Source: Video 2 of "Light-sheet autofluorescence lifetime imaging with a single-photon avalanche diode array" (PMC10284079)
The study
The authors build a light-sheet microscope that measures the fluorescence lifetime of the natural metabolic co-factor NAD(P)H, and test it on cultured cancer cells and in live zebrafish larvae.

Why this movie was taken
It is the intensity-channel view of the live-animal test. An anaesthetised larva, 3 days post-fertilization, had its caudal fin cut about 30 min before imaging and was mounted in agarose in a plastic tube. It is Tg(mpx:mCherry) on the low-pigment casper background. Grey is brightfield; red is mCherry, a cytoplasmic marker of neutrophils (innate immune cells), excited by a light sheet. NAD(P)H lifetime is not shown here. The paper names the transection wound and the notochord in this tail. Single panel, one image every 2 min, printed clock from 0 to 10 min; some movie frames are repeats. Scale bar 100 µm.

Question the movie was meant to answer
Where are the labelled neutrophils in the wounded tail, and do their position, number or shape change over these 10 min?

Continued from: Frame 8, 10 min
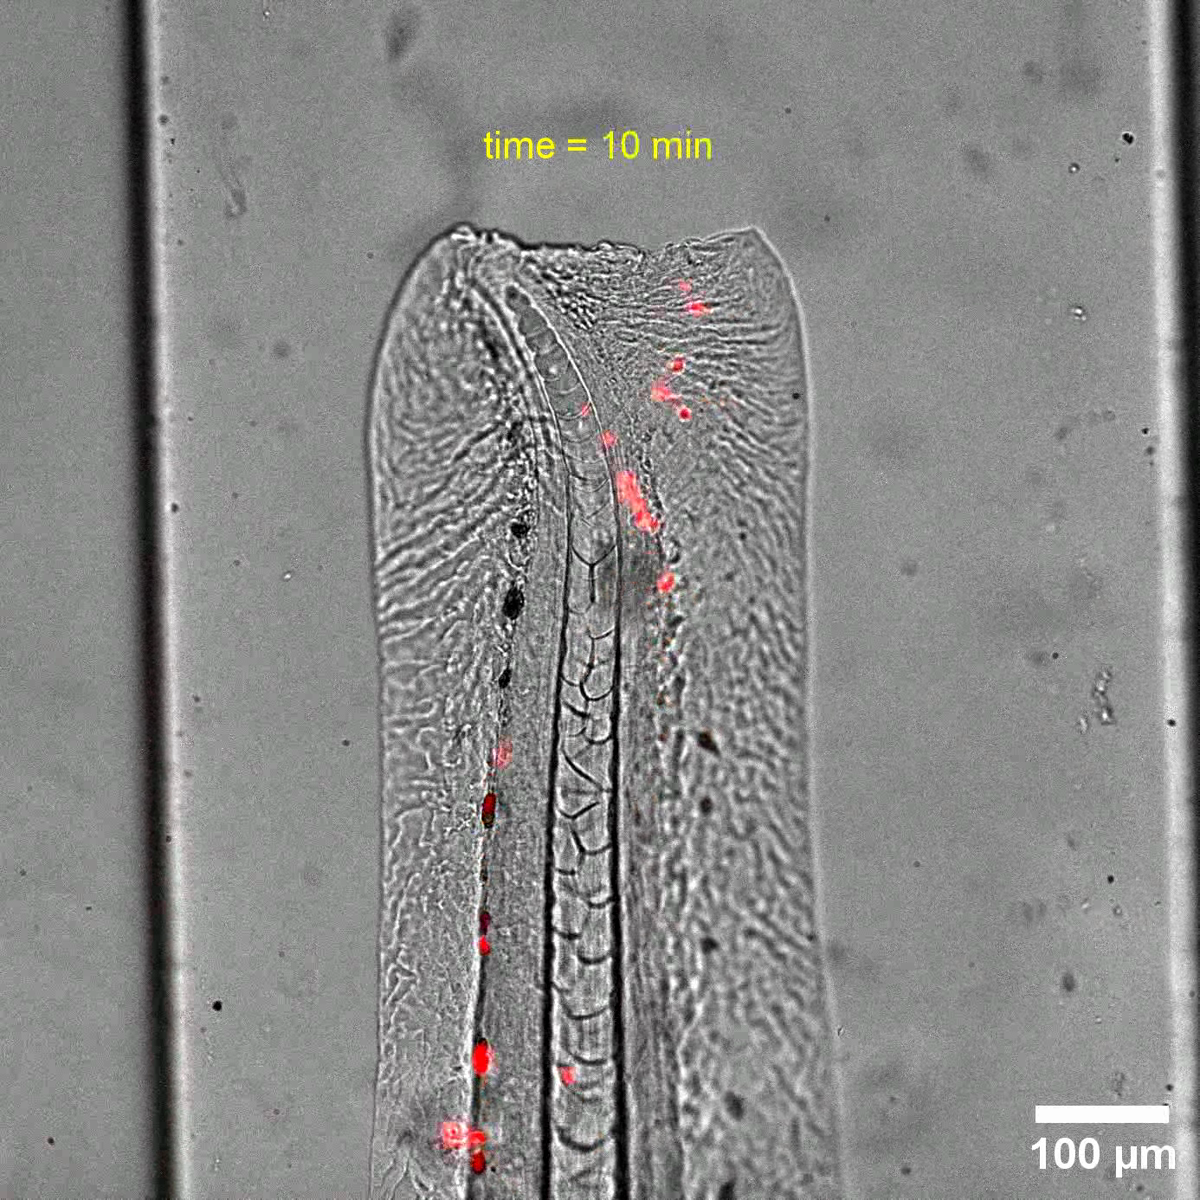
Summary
An amputated larval tail fin releases damage signals. In other zebrafish wound studies, these draw neutrophils from nearby tissue and later from blood-forming tissue of the tail (PMC7604347). Here mCherry in the neutrophil cytoplasm shows patchy movement rather than a coordinated wave.

At 0 min, two clear labelled cells lie in the fin near the cut, and most others lie along the notochord's flanks. From 0 to 8 min, a large neutrophil probably crawls about 110 µm along and past the notochord sheath toward the wound, then pauses; its identity is least certain at 4 min. The cell behind appears to catch up by 10 min. On the opposite flank, one neutrophil probably covers about 100 µm in 10 min, averaging 10 µm/min, while the tissue around it slips the other way.

Near the wound, some cells change shape, and the leading cell shifts sideways by 2 min, then holds about 50 µm from the edge. Labelled cells or fragments in this fin rise from two to about five. Cells entering the thin light sheet could account for some of this rise, because no complete arrival was followed. In other cut tails, neutrophils starting within 200 µm of the wound also showed less net displacement than distant ones, at similar speed (PMC7917198).

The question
The movie answers partly. Neutrophils occupy one fin fold near the cut, both flanks of the notochord and tissue farther back. Positions change: the cell on the opposite flank, followed at every time point, and the ventral-side pair from 4 to 10 min give the best evidence of wound-directed movement. Shapes change too: near the cut, a cell stretched sideways at 6 min is compact by 10 min. Visible number rises in the distal fin, most clearly from 0 to 6 min, and along the opposite flank from 4 min, while signal in the rear of the ventral vessel region fades. The ventral fin loses sharpness as the opposite fin gains it, so the tail is probably tilting through the sheet, and these rises are not a count of recruitment. No cluster forms at the cut edge. Two-minute gaps and a single thin plane leave identities and true numbers uncertain, and without an uncut fish the wound's effect cannot be isolated.

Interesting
1. Deeper tissue moves away from the cut while neutrophils advance. From 0 to 10 min the edge retreats about 5 µm, pigment cells 12–17 µm, the notochord tip about 12 µm and notochord walls farther back 20–27 µm, so the stump lengthens and the notochord appears to slide relative to its flanks. In other work, tail excision makes the trunk contract through reactive oxygen species and pushes notochord cells out toward the wound (PMC6167316). Headward pull by such contraction could fit here, but no cells are seen leaving the notochord; tilting in the mount could add to the shift. I am fairly sure of the shift, not its cause. Tracking landmarks in 3D in cut and uncut tails, with and without blocking reactive oxygen species, would test it.

2. The most persistent movers follow the notochord sheath and the line of pigment cells. Vessels or tissue boundaries may guide them alongside wound cues; in other injured larvae, neutrophils crawl along the outer surface of vessels (PMC7604347). Confidence is moderate. Labelled vessels and matrix, with faster volume imaging, would show the paths; blocking wound hydrogen peroxide would test the cue.

3. Neutrophil signal appears on or beside several dark pigment cells. Steady autofluorescence is unlikely: one pigment cell gave no signal until a neutrophil reached it at 6 min, another lost its signal between 0 and 4 min, and others never showed any. A second neutrophil reached a pigment cell by 8 min and stayed. Neutrophils may pause there, or simply share the path; signal also shows more strongly against pigment. Confidence in a real association is low to moderate. Spectral imaging and unlabelled siblings would help separate these.

